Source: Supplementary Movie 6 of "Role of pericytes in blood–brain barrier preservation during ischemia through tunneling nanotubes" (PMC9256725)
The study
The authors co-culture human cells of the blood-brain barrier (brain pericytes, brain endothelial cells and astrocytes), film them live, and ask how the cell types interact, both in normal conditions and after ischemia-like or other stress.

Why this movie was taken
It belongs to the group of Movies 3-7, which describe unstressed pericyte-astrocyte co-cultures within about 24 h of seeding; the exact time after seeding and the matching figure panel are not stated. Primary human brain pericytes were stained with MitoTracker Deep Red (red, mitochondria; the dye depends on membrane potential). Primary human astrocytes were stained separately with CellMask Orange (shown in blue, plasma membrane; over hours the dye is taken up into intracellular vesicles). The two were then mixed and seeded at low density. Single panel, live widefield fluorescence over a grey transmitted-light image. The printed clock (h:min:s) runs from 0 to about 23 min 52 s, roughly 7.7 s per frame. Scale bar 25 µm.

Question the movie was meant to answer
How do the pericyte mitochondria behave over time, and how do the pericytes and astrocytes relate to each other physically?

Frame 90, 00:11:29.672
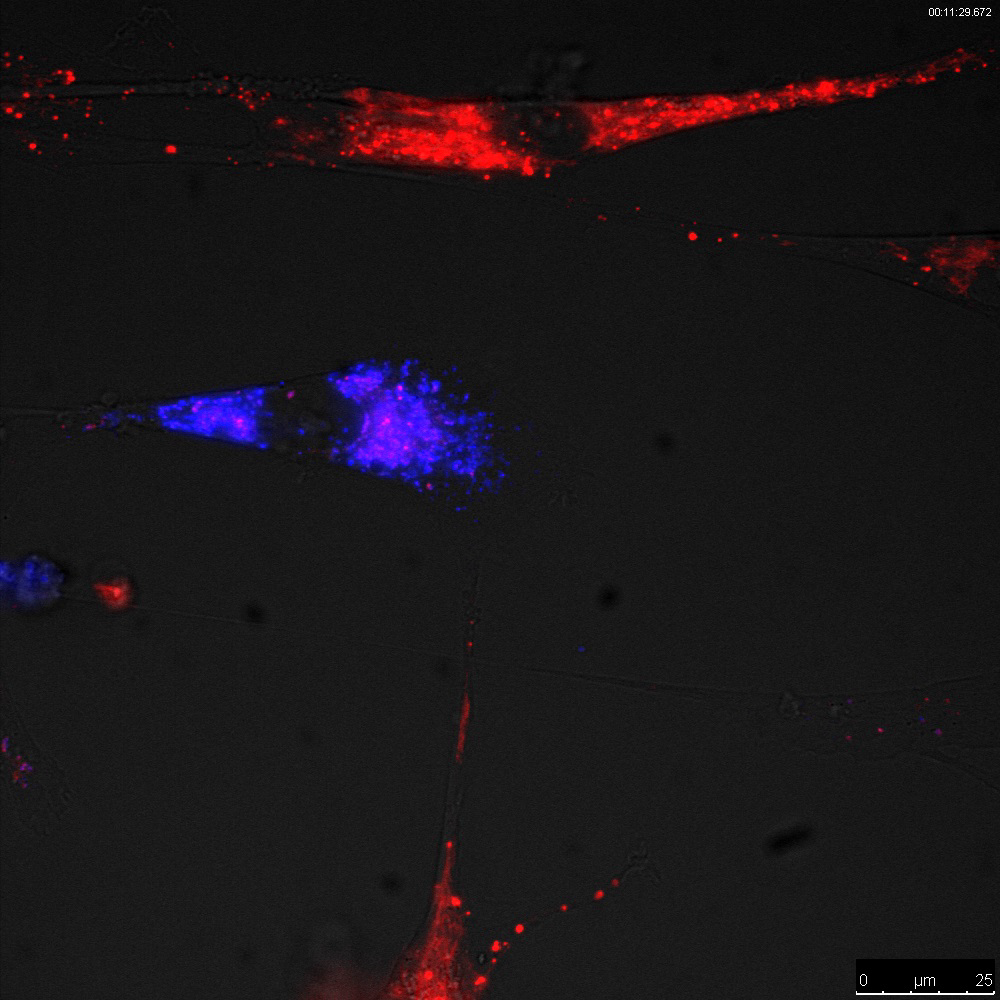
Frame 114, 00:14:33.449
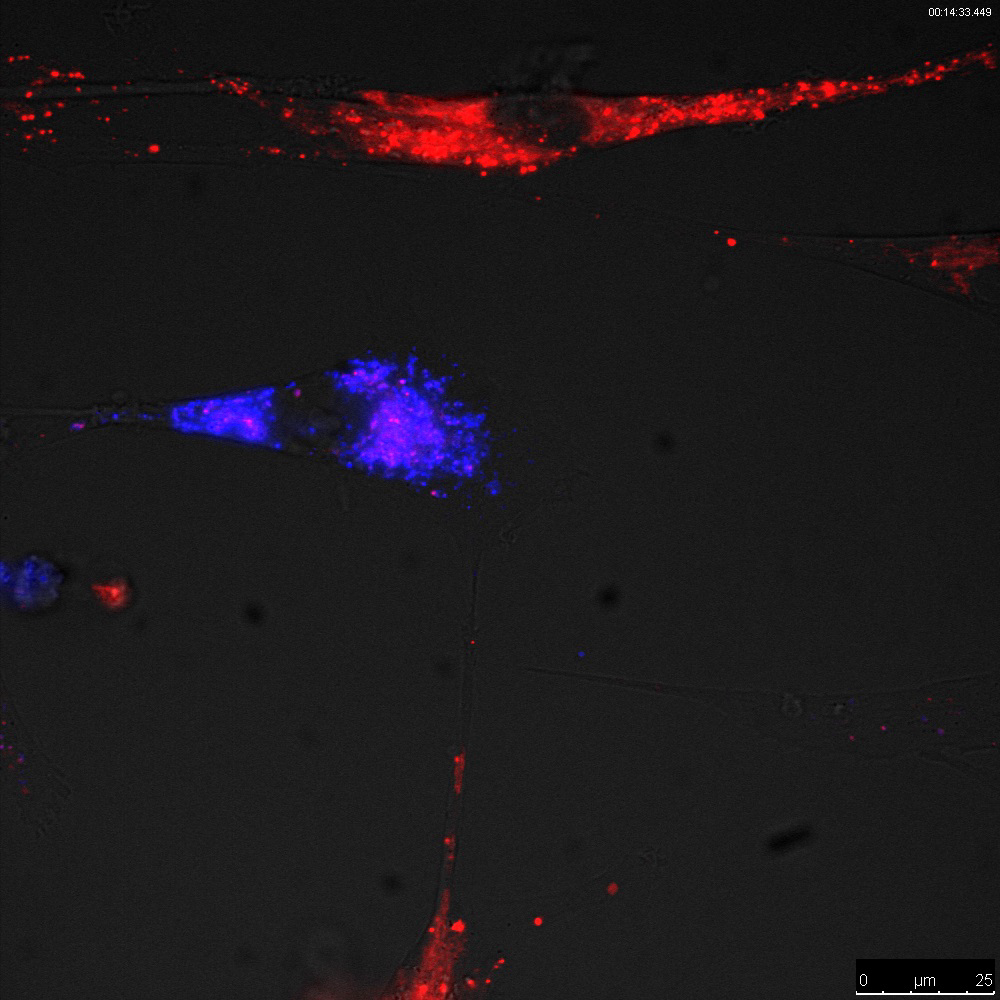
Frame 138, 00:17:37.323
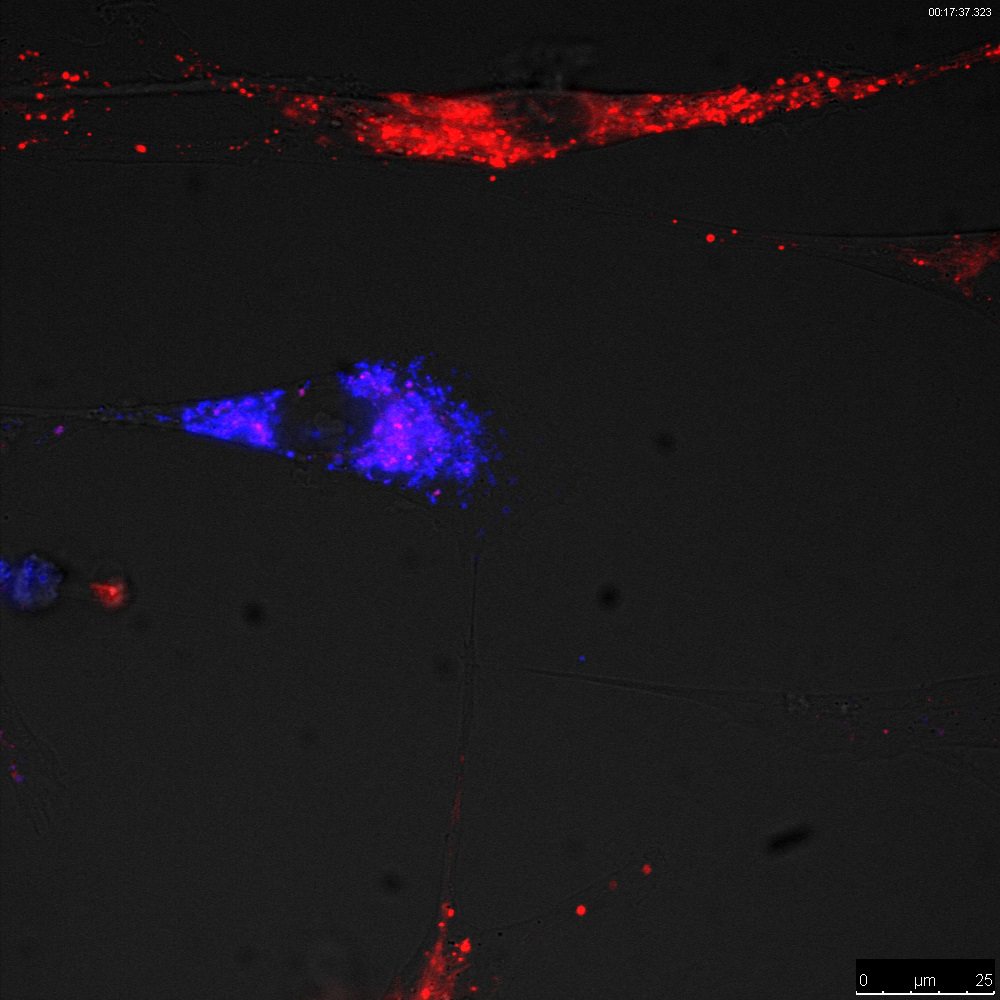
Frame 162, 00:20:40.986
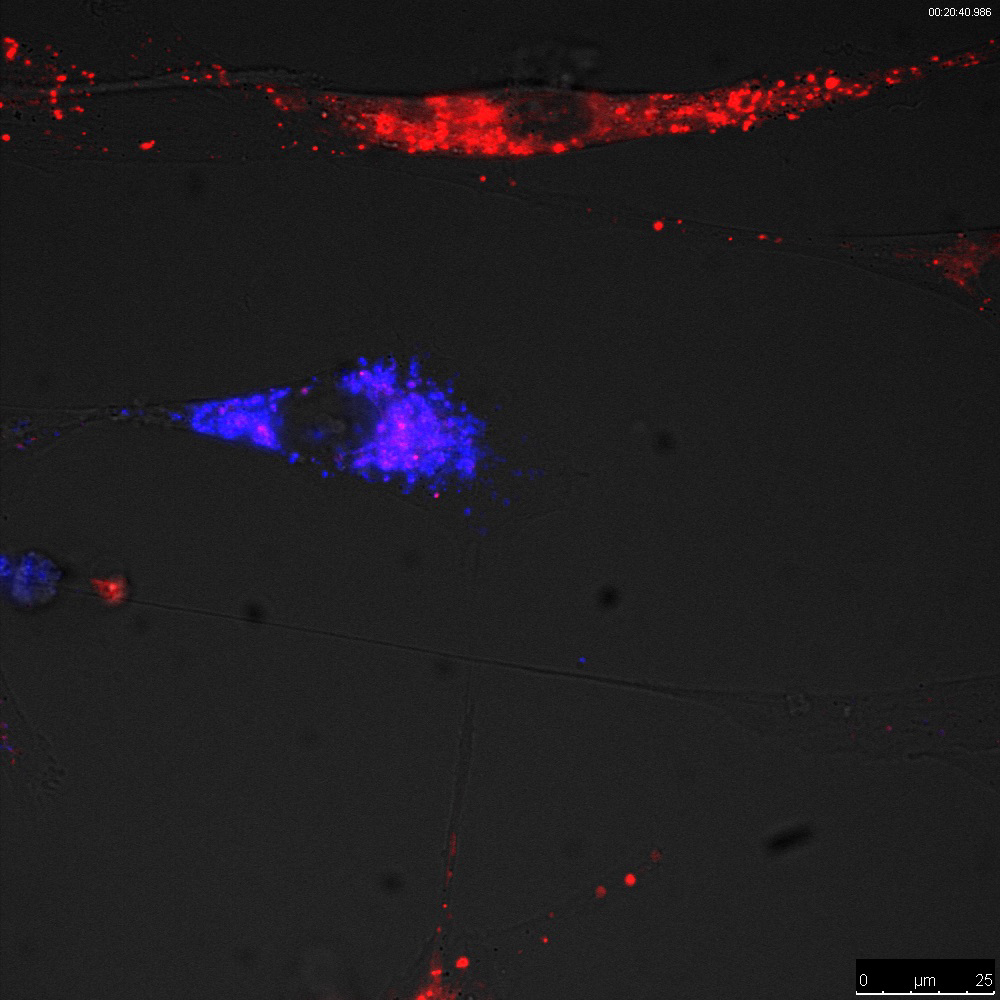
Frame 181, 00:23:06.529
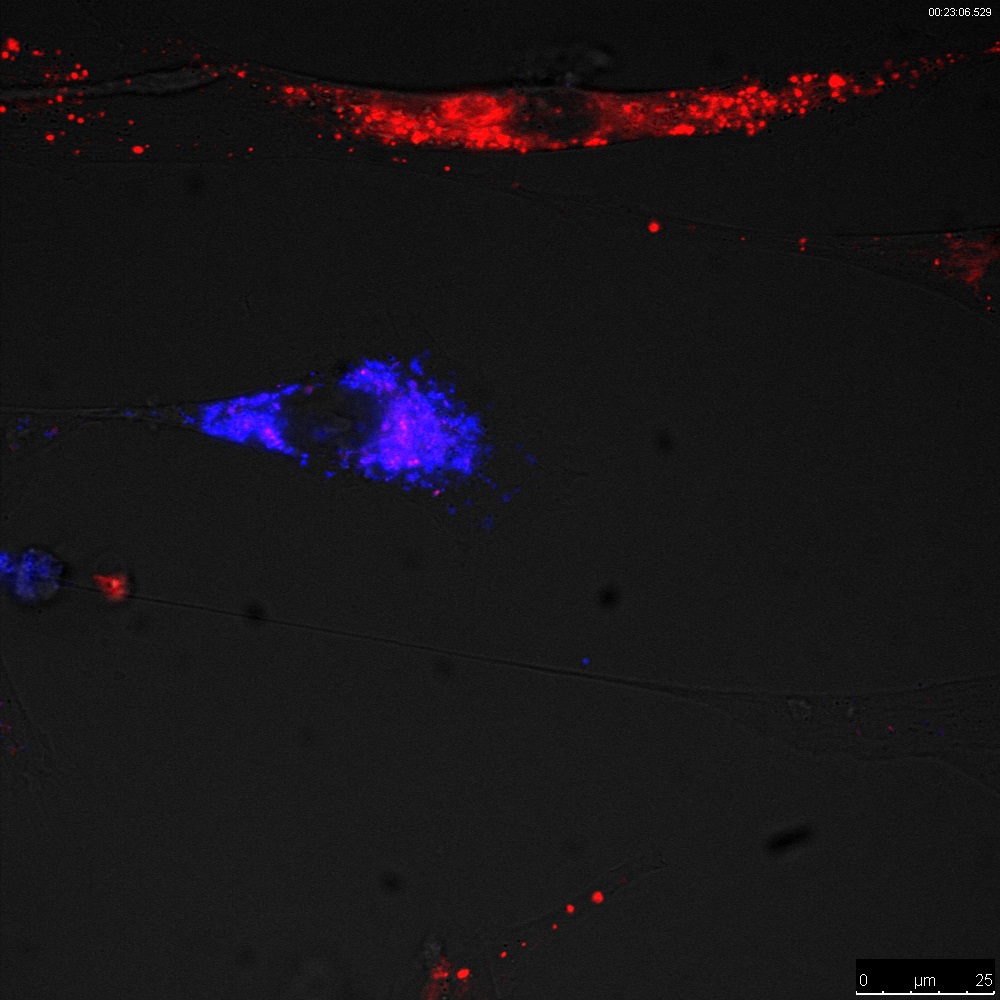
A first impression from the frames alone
The distal process loses its mitochondria minutes before it collapses, so evacuation precedes loss of the branch. Seen: the mid-shaft MitoTracker thread slides back farther than the cell body moves (about 10 µm against 4 µm). The last distal punctum returns by about 16:40, and the mitochondria-free distal shaft persists for minutes. Between about 21:35 and 22:28 the shaft collapses roughly 27 µm into a ruffled stub. Established: mitochondria supply ATP and buffer calcium near adhesions and the cytoskeleton. Inference: dynein-biased evacuation could be an early step in dismantling a branch, either by weakening its adhesions or as a readout of microtubule loss. The order of events in a single process cannot separate cause from consequence, because a cell walking away may empty its trailing process anyway.

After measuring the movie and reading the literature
Cell arm empties of mitochondria, then snaps back
In one pericyte, the trailing arm near an astrocyte lost mitochondria from its far end about five minutes before it shrank back, but its tip was already drawing in and its thread-like link was fading, so one arm cannot show whether emptying caused the collapse.

The tests that would settle cause cannot be run here: mitochondria were not held in or pulled out of branches, and neither microtubules nor adhesions were labelled. What follows is the order of events in one process of one pericyte.

That order is as the first reader wrote. The most distal mitochondrial signal recedes from about frame 30. Bleach-corrected signal in the distal process falls from 35.8 at frame 5 to 0.2 at frame 140, while the bleaching reference loses about 20%. The last distal punctum returns at about 16:00-16:43. A shaft about 24 µm long without mitochondria persists until about 21:27, when its tip runs back about 32 µm in a minute. The proximal shaft still holds mitochondria and sweeps them back.

The transmitted-light image adds what the reader did not report. The tip was already receding, and from about frame 95 a thin tether joins it to a cone on the astrocyte edge. The tether is near background by frames 162-164, before collapse at 168-176; the shaft turns wavy then, as a released process might. Between frames 100 and 130 a bead on the shaft moves 34 px and the mitochondrial thread 37 px, so part of the mitochondrial retreat is shared with the shaft.

Two measurements cut the other way. Mitochondria cleared much farther than the thick tip receded, with some puncta at about 0.25 µm/s, so evacuation is partly active. And the tether starts to fade about when the last distal punctum leaves, as expected if emptying weakened the attachment. Defocus could also contribute to that fading.

I favour ordinary tail withdrawal by a departing cell, with clearance accompanying it (about 70%), over clearance as cause (about 15%). Microtubule loss could underlie either.

None of the five other movies repeats the sequence, and three cannot test it. In Movie 5 a pericyte rear withdraws leaving a mitochondria-bearing fragment. In Movie 9, by eye, an endothelial-astrocyte bridge remains while a segment lacks mitochondria for minutes. One neighbouring process here keeps its mitochondria and survives, which fits either account.

In the text read, Fig. 1 and the supplement, the authors treat these bridges as routes of delivery to astrocytes and do not describe withdrawal. The nearest known result is in axons, where branches hold fewer mitochondria during retraction and local inactivation provokes retraction. Left as new is a single pericyte example with timing in minutes.

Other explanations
Percentages are for the primary cause; rival 2 can coexist with the favoured account.
1. Mitochondrial loss weakens the branch and causes collapse (about 15%). For: emptying first by about 5 min; tether fading begins as the last punctum leaves; precedent in axons (PMC10958033); one neighbouring pericyte process keeps its mitochondria and does not collapse. Against: the tip was already receding; Movie 9 bridge segment persists without visible mitochondria (by eye, endothelial); n = 1.
2. Microtubule loss from the tip empties the branch and permits collapse (not excluded, could underlie either account). No microtubule label; the thin tether is compatible but not specific.
3. Bleaching, defocus or depolarised mitochondria becoming invisible (under 5%). Bleaching reference falls 20-25% while distal signal reaches zero; puncta are followed back.
4. Delivery of the mitochondria into the astrocyte (under 5%). The kymograph front moves toward the pericyte.
5. Phototoxic retraction (about 5%). One other pericyte process survives the same illumination; there is no unilluminated control.

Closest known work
PMC10958033 (opened), nearest: cortical axons. Same: branches hold fewer mitochondria while retracting than while growing; local inactivation of mitochondria promotes retraction. Different: neuronal collaterals over hours with causal tests. Left as new: only one uncontrolled pericyte example, with timing in minutes.
PMC10881163 (opened): states fibroblasts show abrupt retraction of a narrow trailing edge. Same: final collapse. Different: no mitochondria in the passages read.
PMC11217342 (abstract only): microtubule withdrawal gives focal adhesion sliding and disassembly, a possible mechanism.
PMC11394577 and PMC8851476 (abstracts only): pericyte nanotubes form, or are lost in disease; the openings seen do not describe this sequence.

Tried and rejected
Bleaching and duplicated frames: rejected. Automated bead track locked onto a fixed feature after about f130; redone by kymograph, still uncertain there. Red and blue measures along the Movie 9 strand used a misaligned line and are discarded; only the visual reading is kept. Tip positions at f158-162 sit on the search limit and are discarded. Lower-right branch red content fluctuates (8.9 to 40.5 units) with the cell body partly in the box, so no transfer from old to new branch is claimed, and its distal-most mitochondria stop advancing by about f155 and later disappear from that position. Movie 7 appears to be a magnified crop of the same astrocyte, not independent.

